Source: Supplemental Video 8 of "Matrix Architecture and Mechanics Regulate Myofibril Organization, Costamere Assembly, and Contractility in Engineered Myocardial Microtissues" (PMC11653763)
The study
The authors seed purified human iPSC-derived cardiomyocytes (about 100 per tissue, no stromal cells) on synthetic dextran vinyl sulfone fibre matrices suspended between two flexible PDMS posts. They vary fibre alignment, matrix stiffness and post stiffness separately and examine tissue structure and function.

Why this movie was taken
It is part of the calcium handling tests. Tissues were loaded with the calcium dye Cal520-AM (brighter when calcium rises) and imaged live by epifluorescence at 65 frames per second, 37 °C; cultures were normally 7 days old. Greyscale, two panels side by side, one tissue each: left, soft posts (0.41 N/m); right, stiff posts (1.2 N/m). Both have randomly oriented fibres and a soft matrix (0.68 kPa). Scale bar 100 µm. No clock is printed; playback speed and whether every recorded frame is kept are not stated. The iPSC line used here is not stated.

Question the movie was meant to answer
How does the calcium signal behave over time in tissues on random fibres, and does it differ between the two post stiffnesses?

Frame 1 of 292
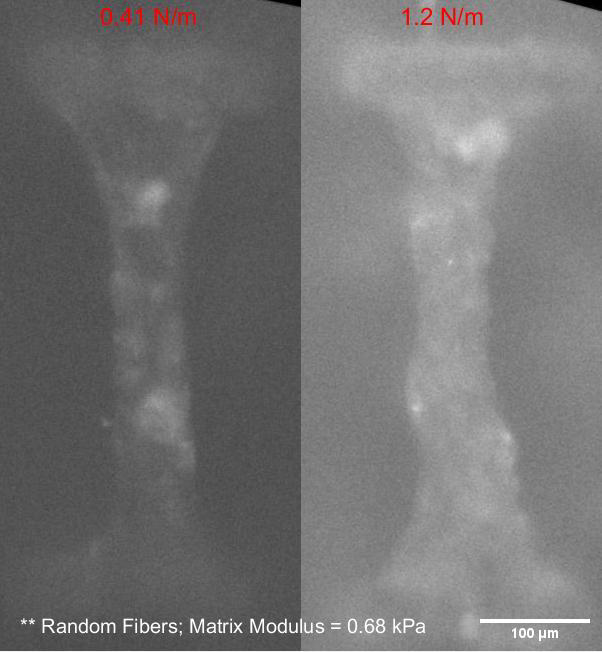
Each tissue is a strip of about 100 human iPSC-derived cardiomyocytes that has pulled its fibre mat into a narrow waist between two flexible posts, flaring where it anchors at either end. In cardiomyocytes generally, an action potential opens L-type calcium channels, and the entering calcium triggers ryanodine receptors to release more from the sarcoplasmic reticulum. Calcium binds troponin and the sarcomeres shorten, then SERCA and the sodium-calcium exchanger clear it and the cells relax. Gap junctions pass excitation between cells so that the strip can fire as one. Cal520 reports the calcium step, and the comparison asks whether posts about three times stiffer, which resist each contraction more, alter its timing or coordination when random fibres give the cells no common axis.

Both tissues are probably between beats, because Cal520 is dim and fairly even along each strip, though one frame cannot prove it. A few brighter patches, near the upper flare in both tissues and lower in the soft-post strip, could be thicker cell clusters, heavily loaded or damaged cells, or locally raised calcium; only their behaviour during a beat will tell. The stiff-post tissue's higher overall signal does not show higher resting calcium, since its cell-free surroundings are brighter too and Cal520 is not ratiometric.

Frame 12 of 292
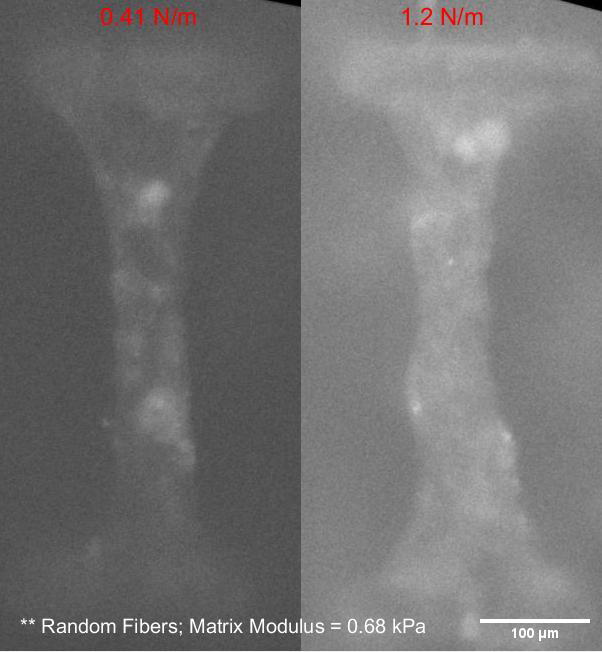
Neither tissue fires during this interval. Cal520 stays at the same low level along both strips, with no rise beyond frame-to-frame noise, and the waists and flares hold their positions, so there is no sign of a twitch either. This supports the earlier reading that both tissues are between beats. If every recorded frame was kept, the interval is only about 0.17 s, much shorter than the usual pause between spontaneous beats in human iPSC-derived cardiomyocytes, so the quiet says nothing yet about beat rate or post stiffness.

The cells are probably in diastole, with SERCA and the sodium-calcium exchanger keeping cytosolic calcium low while the membrane drifts toward its next threshold. The bright patches also hold steady, which argues against brief local calcium releases there; thick clusters, heavy dye loading or cells with lastingly high calcium all remain possible.

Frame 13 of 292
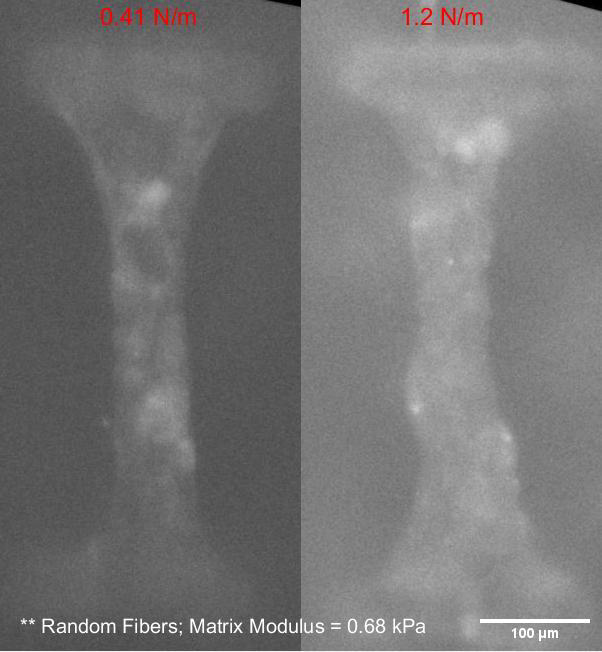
The soft-post tissue begins to fire: Cal520 rises in a single frame step along the strip and into both flares, most clearly in the upper one. Cells throughout this tissue are therefore starting a calcium transient, probably because an action potential spread through gap junctions and triggered sarcoplasmic reticulum release. The cell-free surroundings brighten slightly too, which is probably stray light from the tissue. If every recorded frame was kept, the step is about 15 ms, too short here to show a wavefront; the stronger upper rise probably means more responding cells, since the lower flare brightens in the same frame. Random fibres have evidently not prevented near-synchronous activation.

The strip has not visibly shortened, as expected when calcium rises before force. The bright patch below the upper flare gains about as much light as its neighbours, so its extra resting brightness is a steady excess. Heavily loaded or damaged cells lying over or among active ones would explain that.

The stiff-post tissue stays at rest. Nothing shows that the two tissues share a trigger, so their relative timing will not by itself report post stiffness.

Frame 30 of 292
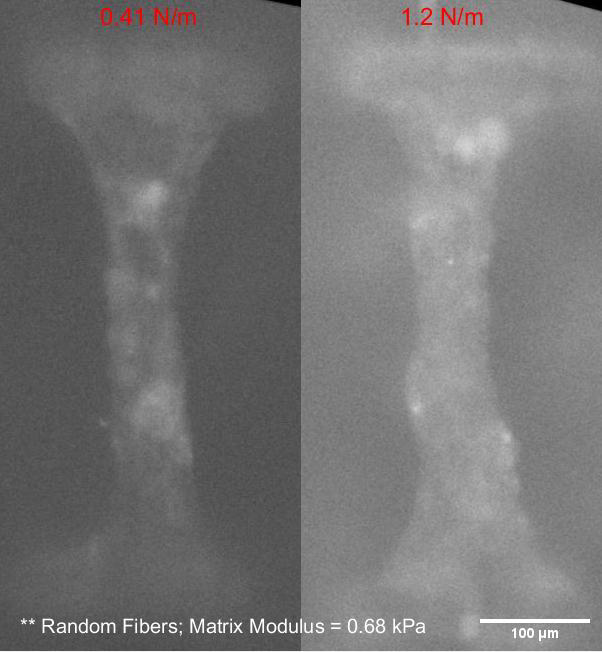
The soft-post tissue completes the upstroke of its calcium transient, contracts, and begins to clear calcium. Cal520 nears its height within about three frames, stays close to it until about frame 25, then falls to less than half of its rise by frame 30. If every frame was kept, this spans about 0.26 s. Segments along the strip reach half of their rise within roughly 5 ms of each other, so no conduction wave is resolved. The fast rise fits sarcoplasmic reticulum release, and the slower fall fits removal by SERCA and the sodium-calcium exchanger.

Force follows calcium: both ends of the strip move inward by about 4 to 5 µm, so the tissue shortens lengthwise and probably bends its soft posts. The strip's middle also shifts sideways by about 6.5 µm, furthest near frame 27 as the calcium plateau ends, and it has only begun to recoil at frame 30. Cross-bridges and post recoil therefore relax later than calcium falls. The added sideways bending suggests uneven pull across the strip, which random fibres could produce, though off-centre anchorage could too.

The lower bright cluster brightens and dims with its neighbours, so it contains active cells, probably stacked thickly. The stiff-post tissue remains at rest.

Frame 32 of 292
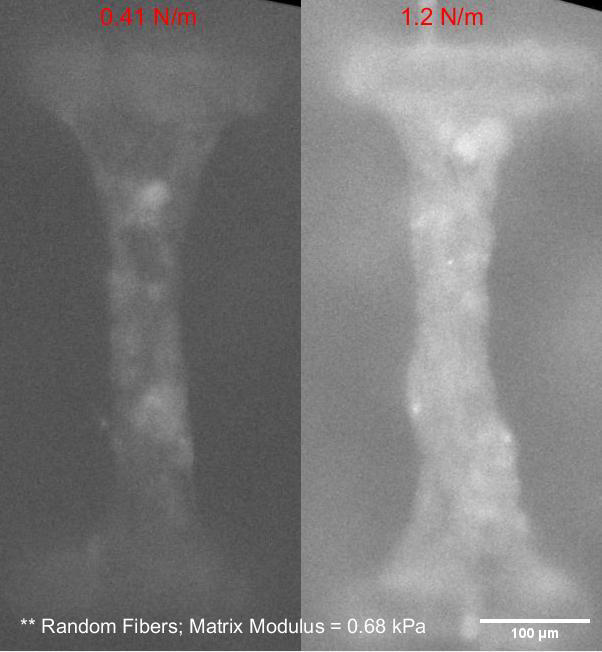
The stiff-post tissue now fires: its cells start a calcium transient, with Cal520 rising from one frame to the next along the whole strip and into both flares. The rise is already visible throughout at frame 31 and grows at frame 32, about 30 ms in all if every frame was kept. No wavefront is resolved, so these cells are probably well coupled by gap junctions despite random fibres. The cell-free surroundings brighten with the same timing by roughly a third as much, probably stray or out-of-focus light, so the apparent size of the transient includes some glow from elsewhere. The strip's outline has moved by no more than about 1 µm, as in the soft-post tissue at the same stage, because force lags calcium.

The bright cells near the upper flare gain nearly as much light as their neighbours, but from a higher resting level, so heavy dye loading or thickness probably explains much of their resting brightness.

The soft-post tissue dims further as its cells keep clearing calcium. The tissues fire out of step, which by itself reveals no effect of post stiffness.

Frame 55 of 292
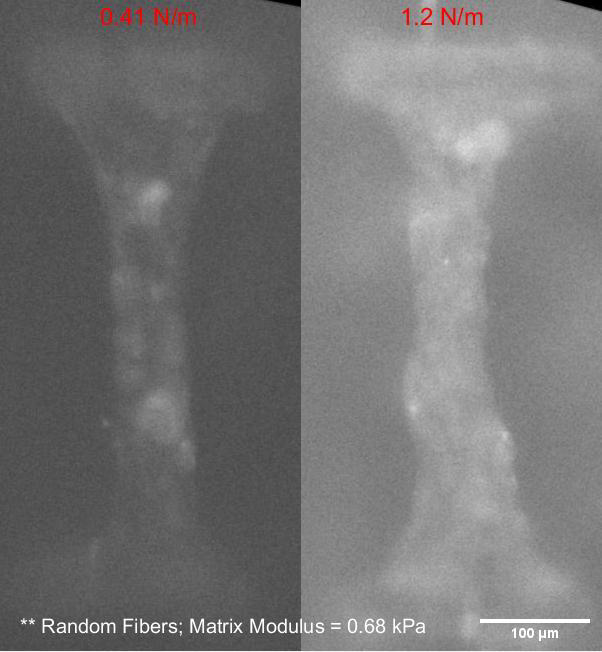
The stiff-post tissue completes its upstroke, contracts and begins clearing calcium. Cal520 climbs steeply, then creeps up to a height reached near frame 41, holds to about frame 45 and falls everywhere together until it is much dimmer at frame 55. If every frame was kept, the interval lasts about 0.35 s. Continued calcium entry and release probably balance removal near the peak, before SERCA and the sodium-calcium exchanger prevail.

Force again lags calcium. The upper end of the strip moves toward the middle by about 4 µm and the lower end by only about 1 µm, while the waist shifts sideways by 3 to 5 µm, furthest near frame 50, and remains displaced as calcium falls. The upper flare's outer edge over the post moves less than 2 µm, against nearly 5 µm in the soft-post tissue's beat, so stiffer posts probably bend less under a similar pull. The bright cells near the upper flare stand out again as their neighbours dim, which fits heavy loading or thickness.

The soft-post tissue does not fire again, and its strip recoils fully by about frame 40. Both tissues show a fast rise and slower fall, but the stiff-post transient differs in shape: it takes about ten frames to peak against about four, and stays above half height for about 0.29 s against 0.24 s. One beat from one tissue each cannot tie this to the posts.

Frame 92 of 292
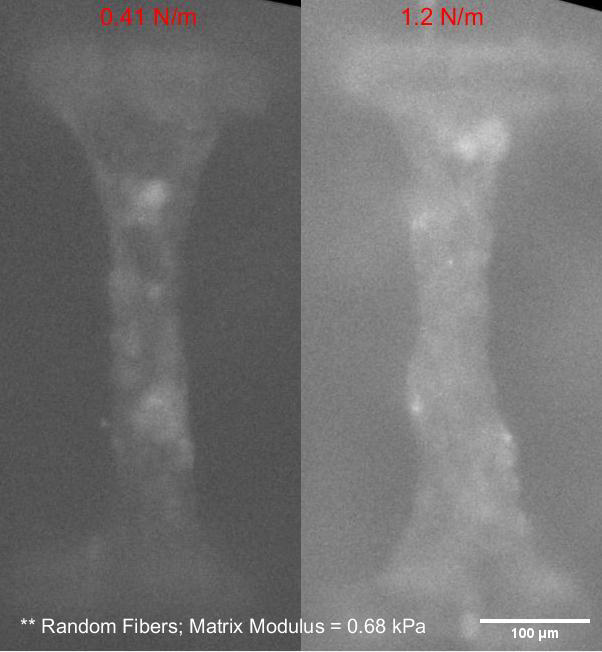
The soft-post tissue fires a second beat. Cal520 rises throughout its strip and flares from frame 72, is near its height by frame 74, then fades more slowly to about a fifth of its rise by frame 92. Its cells have therefore refilled their sarcoplasmic reticulum enough to release calcium again. Onset to onset is 59 frames, about 0.91 s (66 beats per minute) if every frame was kept. The ends again pull inward and the strip's middle shifts sideways by about 6.4 µm, furthest near frame 86. Nearly half of that shift remains at frame 92, so contraction still outlasts the calcium signal. An oval below the upper bright cluster stays darker than its rim, yet it brightens in about the same proportion as the surrounding cells. That fits a thin spot or gap with responding cells or their glow over it better than a silent, dye-loaded cell.

The stiff-post tissue only finishes relaxing: Cal520 drifts slightly lower and the strip recoils about 4 µm, undoing its earlier displacement. It has not refired about 60 frames after its own upstroke, so its cycle may be longer, but one interval cannot establish a post-stiffness effect.

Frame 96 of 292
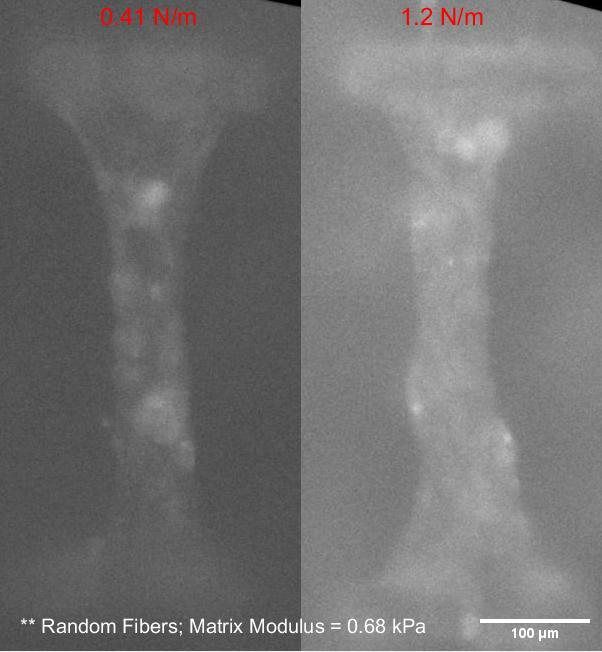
The soft-post tissue is finishing its second beat, with relaxation trailing calcium removal. Its Cal520 signal falls only slightly over these four frame steps (about 60 ms if every frame was kept), so SERCA and the sodium-calcium exchanger have already done most of their work. Meanwhile the middle of the strip shifts sideways by roughly 2 µm, back to within 1 µm of rest, while the bright cluster below the upper flare barely moves. This is probably elastic recoil of the fibres and posts as cross-bridges detach, concentrated in the narrow span away from the anchorage.

The stiff-post tissue shows no clear upstroke or twitch; its slight brightness changes are within flicker. It has now gone about 65 frames (1.0 s) since its own onset, longer than the soft-post tissue's one measured interval. That suggests slower pacing in this tissue, but ordinary variation between tissues could explain it as well as post stiffness.

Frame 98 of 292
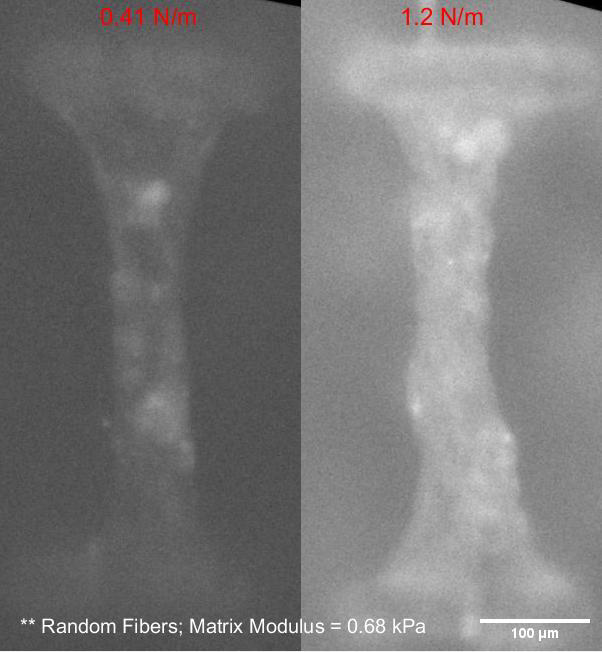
The stiff-post tissue starts its second beat. Cal520 rises along its strip and flares at frame 97 and much further at frame 98, so its cells have recovered from the first beat and are releasing calcium again. The rise again appears along the whole length with no resolved wavefront, which supports good electrical coupling on random fibres. Some neighbouring patches in the strip brighten more than others, probably from differences in thickness, dye loading or release. The outline has barely moved, since force has yet to build.

Onset to onset is about 66 frames, or 1.02 s (59 beats per minute) if every frame was kept, against about 0.91 s in the soft-post tissue. The stiff-post tissue is thus modestly slower here, but one interval from each cannot separate post stiffness from differences in spontaneous pacing.

The soft-post tissue stays dim, its cells close to resting calcium and its strip fully recoiled, with no new upstroke.

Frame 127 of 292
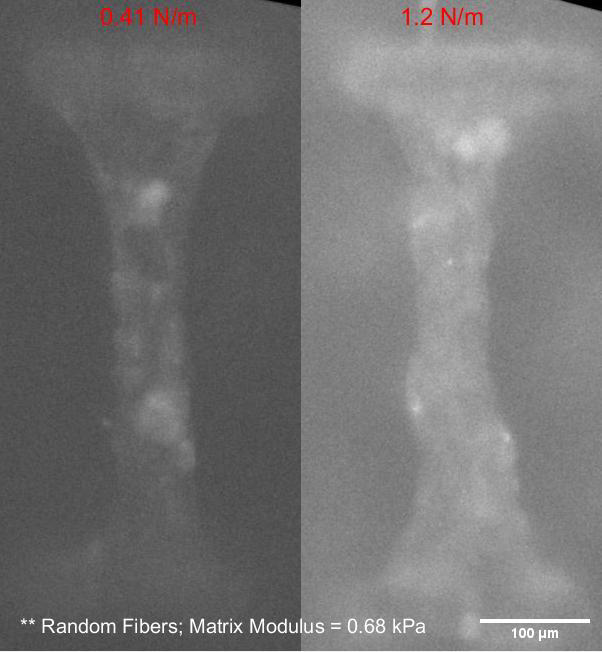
The stiff-post tissue completes its second beat. Its calcium transient rises from frame 98 to a high level at frames 103 to 110, then falls along the strip and flares together until Cal520 is much dimmer at frame 127. Release outpaces removal at first, and then SERCA and the sodium-calcium exchanger probably dominate. The timing closely repeats the first beat, so these cells cycle calcium reproducibly. A small bright spot in the upper waist moves about 4 µm lengthwise and 4.5 µm sideways. The lengthwise shift peaks near frame 113 and reverses before the sideways one, and the spot has nearly returned by frame 127. Shortening therefore peaks as calcium begins to fall, and relaxation is now well under way.

The soft-post cells stay at rest, with neither a new transient nor movement, because their strip had already recoiled. At frame 127 they are 55 frames past their second onset, so they are nearly due.

The stiff-post transient again stays above half height for about 0.28 s, against 0.24 s in both soft-post beats. The difference is therefore repeatable in these two tissues, although its cause is open.

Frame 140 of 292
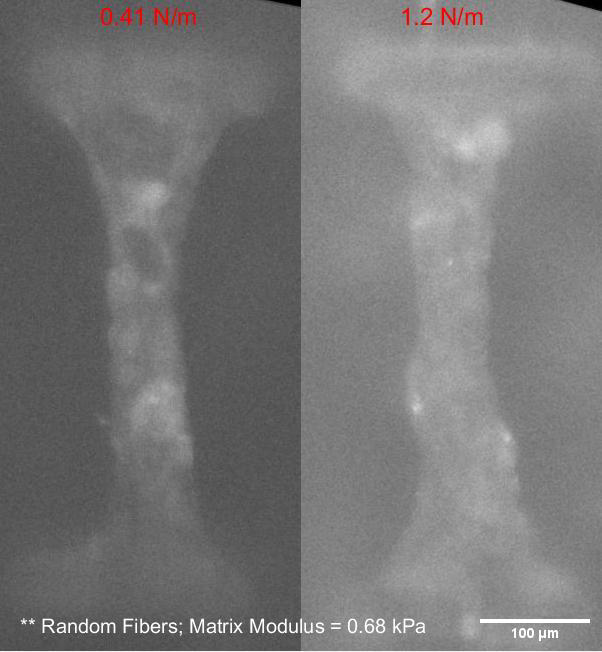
The soft-post tissue fires its third beat, so its cells have again refilled their calcium stores and reached threshold. Cal520 starts to rise along the strip and flares at frame 131, climbs steeply at frame 132, is highest at about frames 134 to 136, and is easing only slightly by frame 140, when removal is beginning to exceed release. This onset comes 59 frames after the second (about 0.91 s if every frame was kept), the same as the first interval, so the rhythm is steady so far.

Contraction follows: the outline has moved by no more than about 1 µm at frame 133, but by frame 140 the middle of the strip has shifted about 5 µm sideways and the lower bright cluster about 5 µm inward, while the upper bright cluster moves only about 1 µm. Repeated bending of this same span suggests a lasting asymmetry in pull or anchorage.

The stiff-post cells only dim slightly, still clearing calcium, with no new upstroke 43 frames after their second onset.

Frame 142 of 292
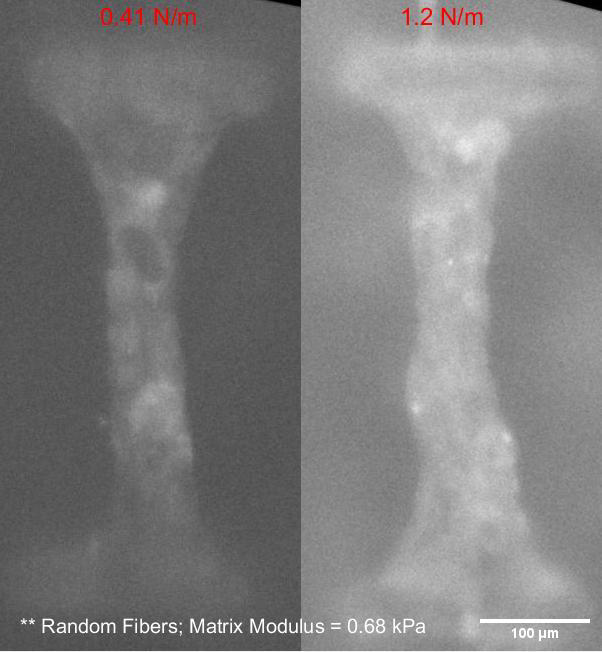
The stiff-post tissue fires its third beat, earlier than its own rhythm predicted. Cal520 rises along the whole strip and into both flares at frame 141 and much further at frame 142, still with no resolved wavefront, so the cells remain well coupled on random fibres. Some cells in the upper waist that blended in at frame 140 now stand out from their neighbours, while the outline has barely moved because force has yet to build.

This onset comes about 44 frames after the second (0.68 s if every frame was kept), against about 66 (1.02 s) before. The earlier suggestion of slower pacing in this tissue therefore no longer holds; its rhythm is irregular. An early pacemaker discharge or a premature beat from another site could explain this, though missing frames could mimic it. The next transient's height may show whether calcium stores had time to refill.

The soft-post cells dim slightly as calcium removal begins to exceed release, while their strip stays displaced.

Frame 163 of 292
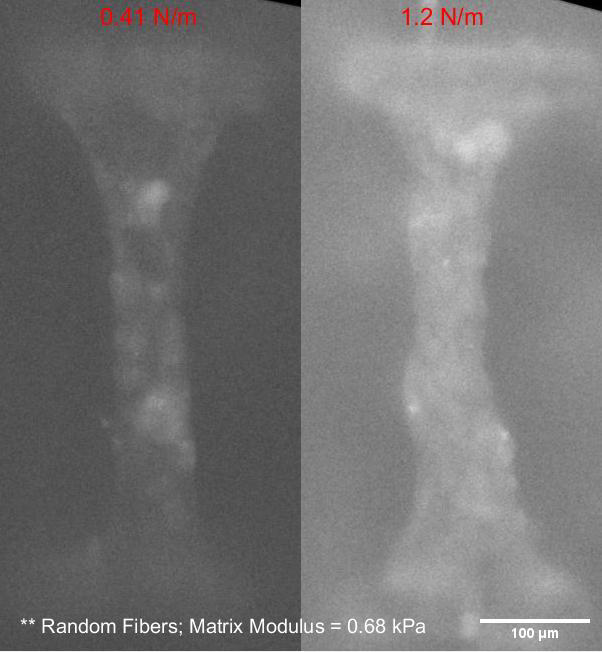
The stiff-post tissue completes its early third beat. Cal520 climbs further from frame 142, stays high at about frames 145 to 153, then falls along the strip and both flares together until it is much dimmer at frame 163. Despite the short preceding pause the transient is strong, so the sarcoplasmic reticulum had largely refilled, but its rise is about 5% smaller than the second beat's and it stays above half height about 15 ms less. A slightly smaller, shorter transient is what incomplete recovery after a short pause would produce, which favours a truly early beat over missing frames. Contraction lags again: the small bright spot in the upper waist moves obliquely by several micrometres, furthest lengthwise near frames 153 to 156. By frame 163 the lengthwise motion has largely reversed but a sideways shift of about 4 µm remains, so relaxation is incomplete.

The soft-post cells return close to resting calcium. Their strip is displaced furthest near frame 146, by about 6.5 µm, has recoiled halfway by about frame 151 and is back within 1 µm by frame 156, which fits cross-bridge detachment and elastic recoil trailing calcium removal. Even this early stiff-post transient is longer than the soft-post ones (about 0.27 against 0.24 s), so beat interval alone does not explain the difference between the tissues.

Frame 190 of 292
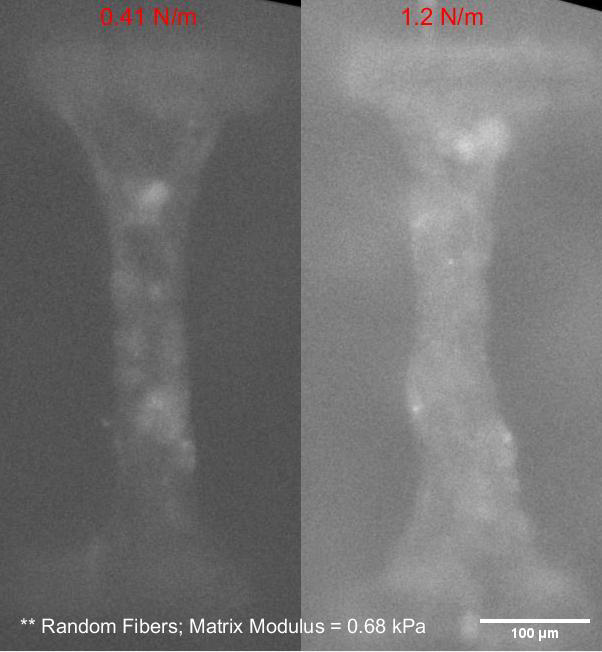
Both tissues spend almost all of this interval in diastole. The stiff-post tissue completes relaxation after its early third beat. Cal520 fades a little further along the strip until about frame 185 and then levels off, while the small bright spot in the upper waist shifts about 4 µm sideways, nearly all by frame 172, and then stays put. Cross-bridges have therefore probably detached and the fibres have recoiled before SERCA and the sodium-calcium exchanger bring calcium to a steady resting level.

This tissue has not refired 49 frames after its third onset (0.75 s if every frame was kept), already longer than the preceding 44-frame interval. The early beat was therefore not the start of steady pacing at that shorter interval, which favours an isolated premature discharge or a variable pacemaker.

The soft-post cells rest without movement until the last frame, when Cal520 rises faintly: their fourth upstroke is just starting. It comes 59 frames after the third onset (0.91 s), exactly on their rhythm.

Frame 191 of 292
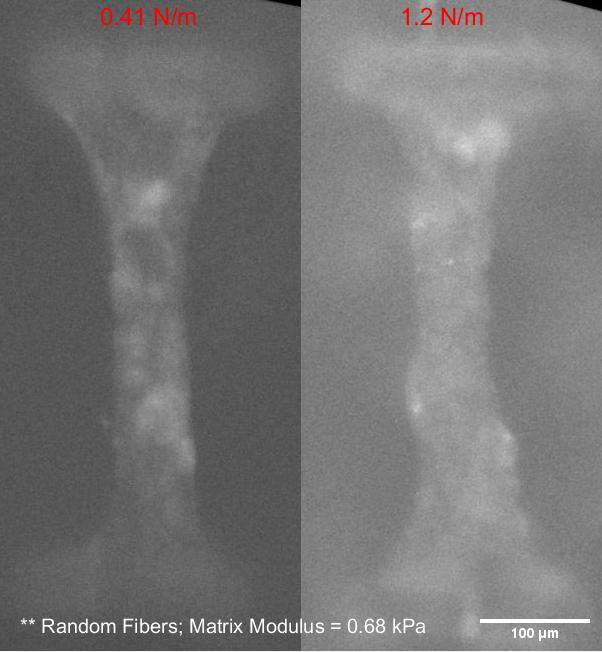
The soft-post tissue's fourth beat is now under way. Its cells develop the calcium transient together: Cal520, only faintly raised one frame earlier, jumps along the strip and in both flares, while the cell-free surroundings brighten weakly, probably with stray light. Gap-junction coupling has therefore again recruited the whole strip too quickly for a wavefront to be resolved. This beat comes about 59 frames after the third (0.91 s, or 66 beats per minute, if every frame was kept), so three successive intervals now agree to within about a frame and this tissue's pacing is steady. The outline has moved by no more than about 1 µm, since cross-bridge force has yet to build.

The stiff-post tissue shows only slight local changes, too small to call an upstroke. Its irregular rhythm contrasts with its neighbour's, but one tissue per condition cannot tie that to post stiffness.

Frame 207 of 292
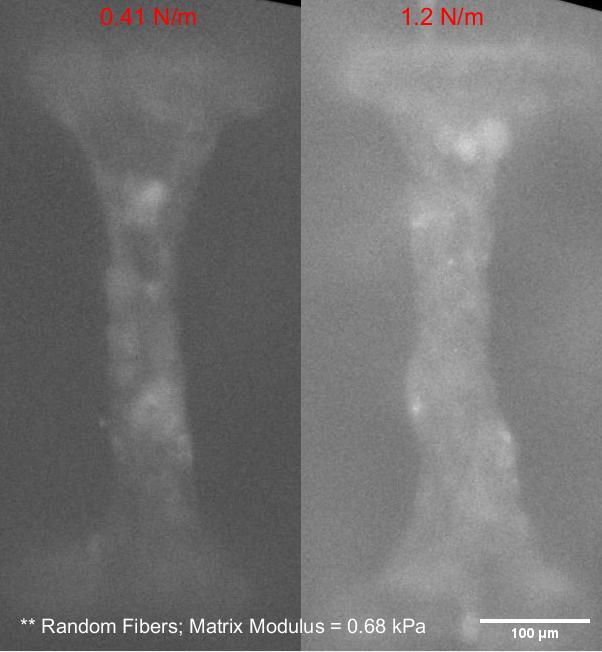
The soft-post tissue carries its fourth beat through the calcium peak, contraction and much of calcium clearance. Cal520 is highest near frames 193 to 196, then fades throughout the strip and flares by frame 207, when about two-fifths of the rise remains. If every frame was kept, the interval lasts 0.25 s. The ends pull inward by several micrometres and the middle of the strip shifts about 6.5 µm sideways, mostly by frame 199 and furthest near frame 204, and stays displaced as the signal falls. Attached cross-bridges probably still hold force while SERCA and the sodium-calcium exchanger clear calcium. The same order and bending recur, so excitation–contraction coupling looks stable from beat to beat.

The stiff-post cells stay near resting calcium, with no clear upstroke or twitch. They have now waited 66 frames (1.02 s) since their third onset, matching their first interval. If the third beat was premature and reset the pacemaker, they are about due; an unreset pacemaker would fire near frame 229. Later frames can distinguish these only if the underlying rhythm is regular.

